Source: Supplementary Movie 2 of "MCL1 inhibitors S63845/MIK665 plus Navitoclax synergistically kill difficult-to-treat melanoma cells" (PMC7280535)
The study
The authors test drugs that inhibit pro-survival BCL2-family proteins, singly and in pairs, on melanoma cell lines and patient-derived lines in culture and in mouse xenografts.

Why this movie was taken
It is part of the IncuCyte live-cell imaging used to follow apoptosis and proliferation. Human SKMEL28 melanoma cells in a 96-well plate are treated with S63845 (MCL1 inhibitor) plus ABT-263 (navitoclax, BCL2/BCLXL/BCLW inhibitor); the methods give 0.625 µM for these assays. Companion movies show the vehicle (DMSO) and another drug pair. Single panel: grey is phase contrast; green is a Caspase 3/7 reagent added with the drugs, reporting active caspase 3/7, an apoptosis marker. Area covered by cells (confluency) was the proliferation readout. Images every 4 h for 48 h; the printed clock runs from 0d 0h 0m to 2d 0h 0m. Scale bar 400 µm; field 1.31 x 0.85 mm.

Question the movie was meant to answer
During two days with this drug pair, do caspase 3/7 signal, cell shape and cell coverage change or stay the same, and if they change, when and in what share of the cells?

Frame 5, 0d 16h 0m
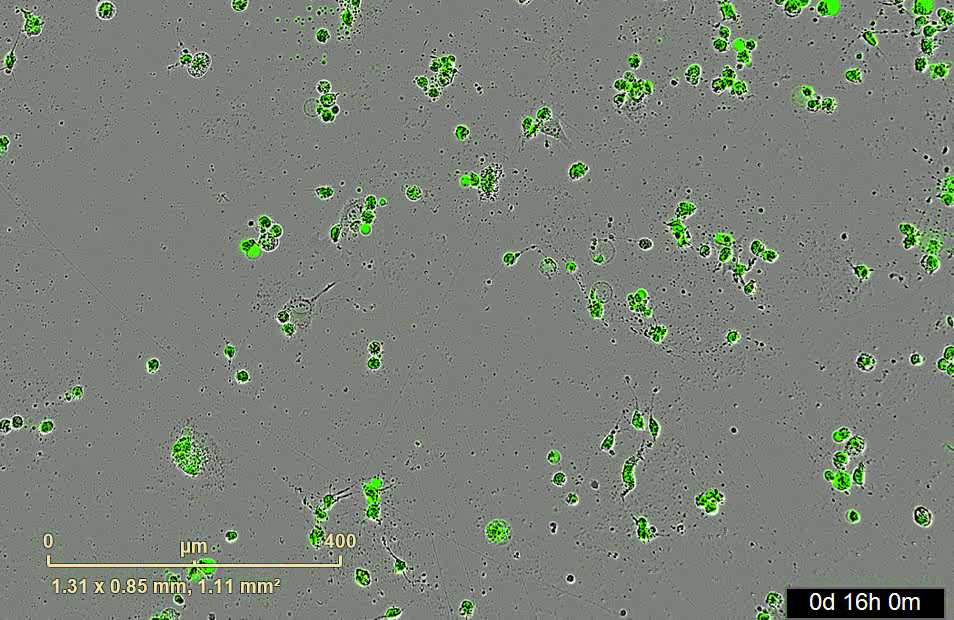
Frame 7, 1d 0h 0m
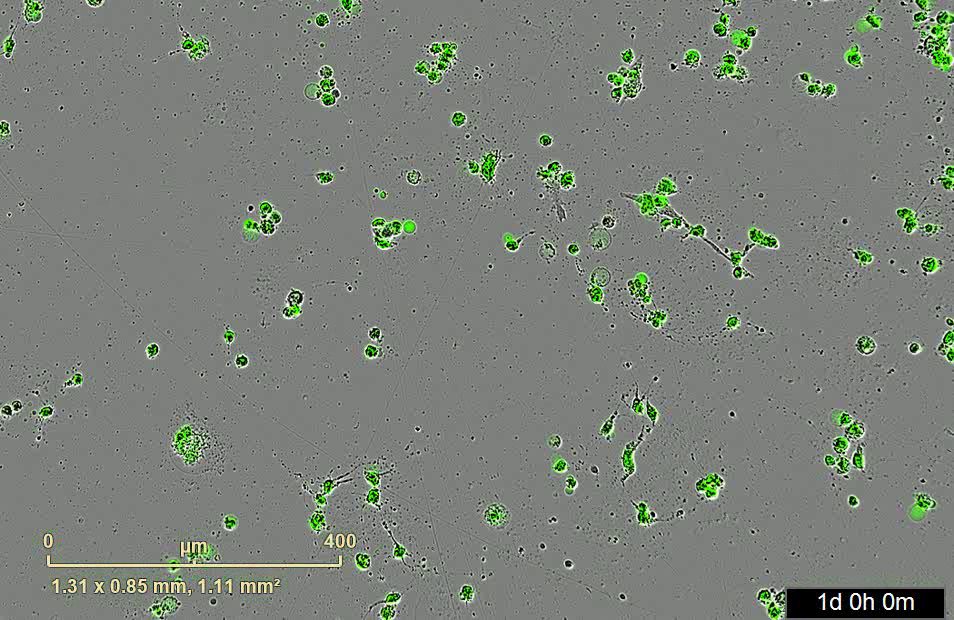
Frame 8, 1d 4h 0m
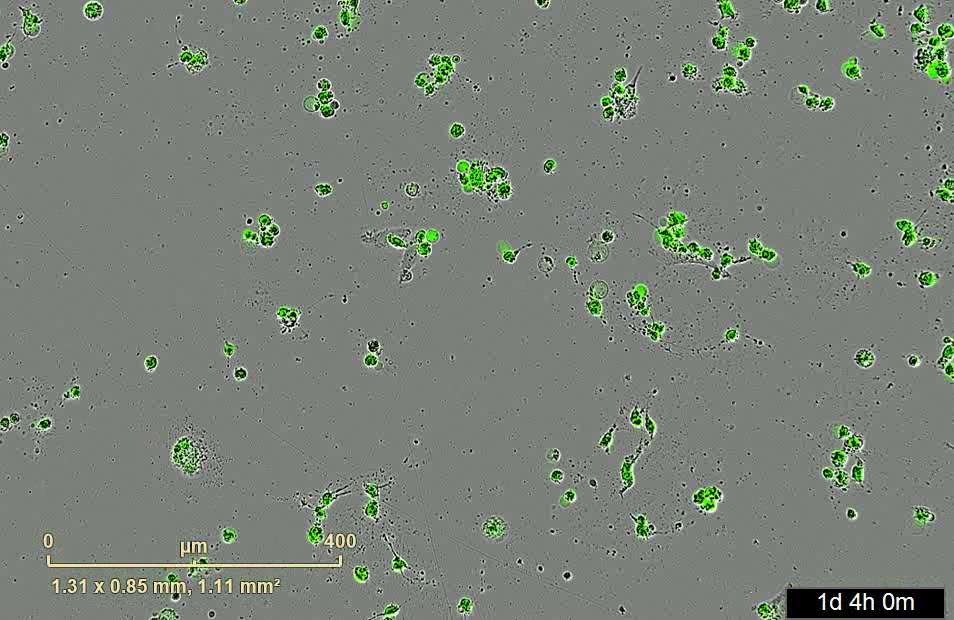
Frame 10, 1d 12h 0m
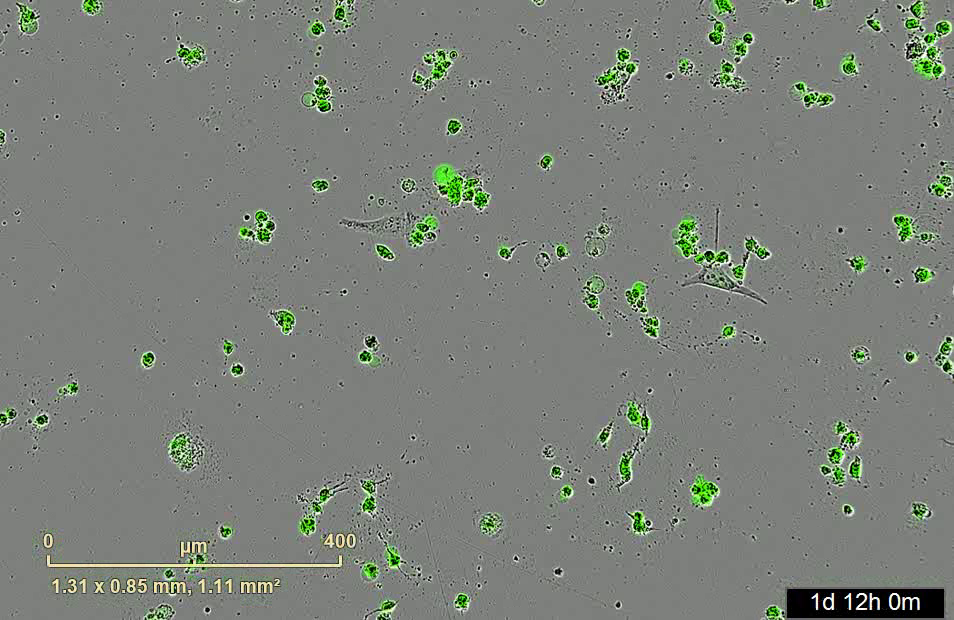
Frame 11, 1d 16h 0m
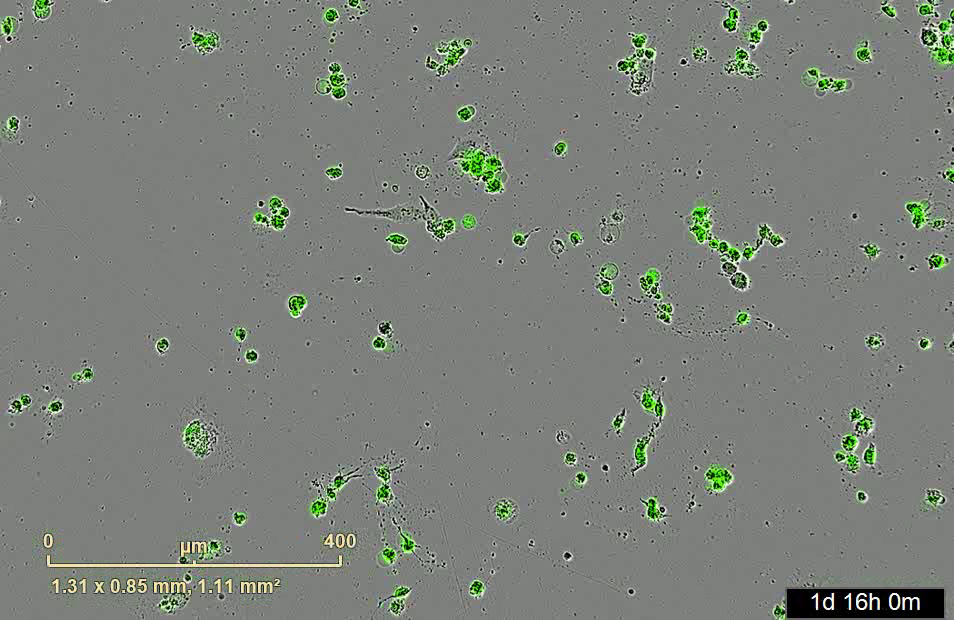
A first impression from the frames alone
Probable survivors repeatedly contract until they look like corpses, then respread. Seen: the left-of-centre cell is compact and indistinguishable from corpses at 24 h, yet a broad cell with several processes emerges from the same place at 28 h. The right-central spindle withdraws by 16 h, a sheet appears at 28 h and a broad cell at 36 h, then it rounds at 40 h and a sheet returns by 48 h. The upper-right cluster shows and withdraws processes more than once. The upper-centre cell disappears into its cluster by 28 h, and a sheet protrudes at 40 to 48 h. Known: caspases can drive ROCK1-mediated contraction, and some cells recover from sublethal caspase activity. Inference: cells near the BAX/BAK threshold may cycle through reversible contraction, for example from partial mitochondrial permeabilisation, adhesion loss or stress. If so, shape at one time point misclassifies the few cells that matter most. Four-hour gaps leave each cell's identity inferred.

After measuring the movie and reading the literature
Surviving cells ball up or hide among corpses
After two melanoma drugs kill most cells, a few survivors crawl among the dead, and two of them could be seen to become compact and flatten again once each; untreated cells also ball up and vanish as balls within four hours, so nothing here shows repeated entry into and escape from cell death.

What the movie cannot test comes first: it has no nuclear, mitochondrial or calibrated single-cell caspase signal, and frames are 4 h apart. The proposed cause, cycles of contraction near the BAX/BAK threshold, is therefore untested, and the rate of rounding per survivor was not compared with vehicle.

SKMEL28 cells given S63845 plus ABT-263 mostly die within 8 to 12 h, leaving a few flat cells among green corpses. Of four sites named by the first reader, two show one compact-then-spread episode each, none shows a proven repeat in one followed cell, and two (upper-centre, upper-right) cannot be followed. The left cell is compact in a cluster at 24 h and broad at 28 h. Corpses ride with it for about 145 um (hand-read), so a live cell is hauling the cluster. The right cell is a polygon at 36 h, a ball at 40 h, a granular disc at 44 h and a sheet at 48 h.

The right ball is about 25 um across with green 18-27, against 58-63 for three corpses beside it. Size alone would not do: 19 of 21 large round bodies in this movie are green. In vehicle 66 of 69 are dim. Vehicle balls are transient: a ball is still present 4 h later in 5 of 36 cases, near the chance level of 13 of 144, whereas 150 of 154 small green bodies in the drug movie stay (chance 107 of 589). Several vehicle balls carry a plate-like band, suggesting mitosis. So rounding followed by loss of the round form does not need the drug. The vehicle registration is modest, and that culture is denser.

Evidence against my reading: no daughter pair follows the right ball. The left cluster's centre is greener when compact (33) than before (15) or after (3.5), as a caspase pulse would predict, although bright corpses surround it and colour is stored in coarse blocks. By shape alone the left cell could be taken for a corpse at 24 h.

The other SKMEL28 drug pair has similar dim, shape-changing survivors. MB4667 has none clear enough to test. The paper plots bulk caspase and confluency only. Repeated reversible shrinkage in cells that survive caspase activation has been filmed in HeLa cells with a sensor (PMC9942801); only the drug setting would be new.

I conclude that two single episodes are real, best explained by motility, overlap with corpses and ordinary rounding (about 70%). Sublethal caspase cycling is unsupported (about 8%). The modest lesson, from one clear ball, is that green and size together are a better guide to a survivor than shape.

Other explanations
(a) Reversible contraction from sublethal caspase activity (the reader's mechanism). For: known elsewhere (PMC9942801); drug is present; left cluster centre rises 15.3 to 32.8 and falls to 3.5 across the contraction. Against: the right cell shows no green pulse (22.6, 17.9-26.5, 23.1); colour is stored in about 16 px blocks so spill is likely. Tests needed (caspase sensor, mitochondrial dye, minute-scale tracking) cannot be run here. About 8-10%. 
(b) Attempted mitosis in the right cell at 40 h, a part of the best explanation. For: 25 um, dim, round. Against: no daughter pair. About 35%. 
(c) Compact and emerging cells are different individuals. For: 4 h gaps and several live cells near the left cluster at 12 h. Against: the left cell's corpse cargo is continuous. About 15-20% for the left and right cells; cannot be judged at the other two sites. 
(d) Imaging artefact. Excluded for the left and right shape changes: nearby corpses stay sharp and registered.

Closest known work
PMC9942801 (opened, passages), nearest: HeLa cells that survive direct executioner-caspase activation show several brief shrinkage events, multiple pre-mitotic shrinkages and transient post-mitotic shrinkage. Same: reversible, repeated shrinkage in survivors. Differs: inducible caspase, washout, a sensor and close time sampling; here constant BH3 mimetics, dim cells, 4 h gaps. Left as new: only the setting, and the single episodes seen here do not establish repetition or caspase involvement. 
PMC6170572 (opened, passages): anastasis review, shrinkage and blebbing reversed after removing the stimulus. 
PMC11799124 (opened, passages): CD24 in mouse melanoma cells with apoptotic features that recover. 
PMC6482196 (opened, passages): MCL1 plus BCLXL inhibition in melanoma; no matching survivor imaging in passages read. 
PMC9018395 (abstract only): minority MOMP. PMC10970841 (abstract opening only): the same drug classes in melanoma.

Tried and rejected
Threshold segmentation was dominated by debris. A first round-body detector marked blank background; replaced by one needing a dark interior and bright ring, which still misses bodies in clusters. Two attempts to register DMSO failed (scores 0.04-0.06); a texture-based one gave usable but modest peaks. With a strict peak rule 6 of 8 DMSO pairs were rejected and 1 of 10 balls persisted; with all pairs 5 of 36. Automatic tracking of isolated corpses (scores 0.35-0.6) is not used. Rounding rate per live cell was not measured, so drug and vehicle frequencies are not compared.

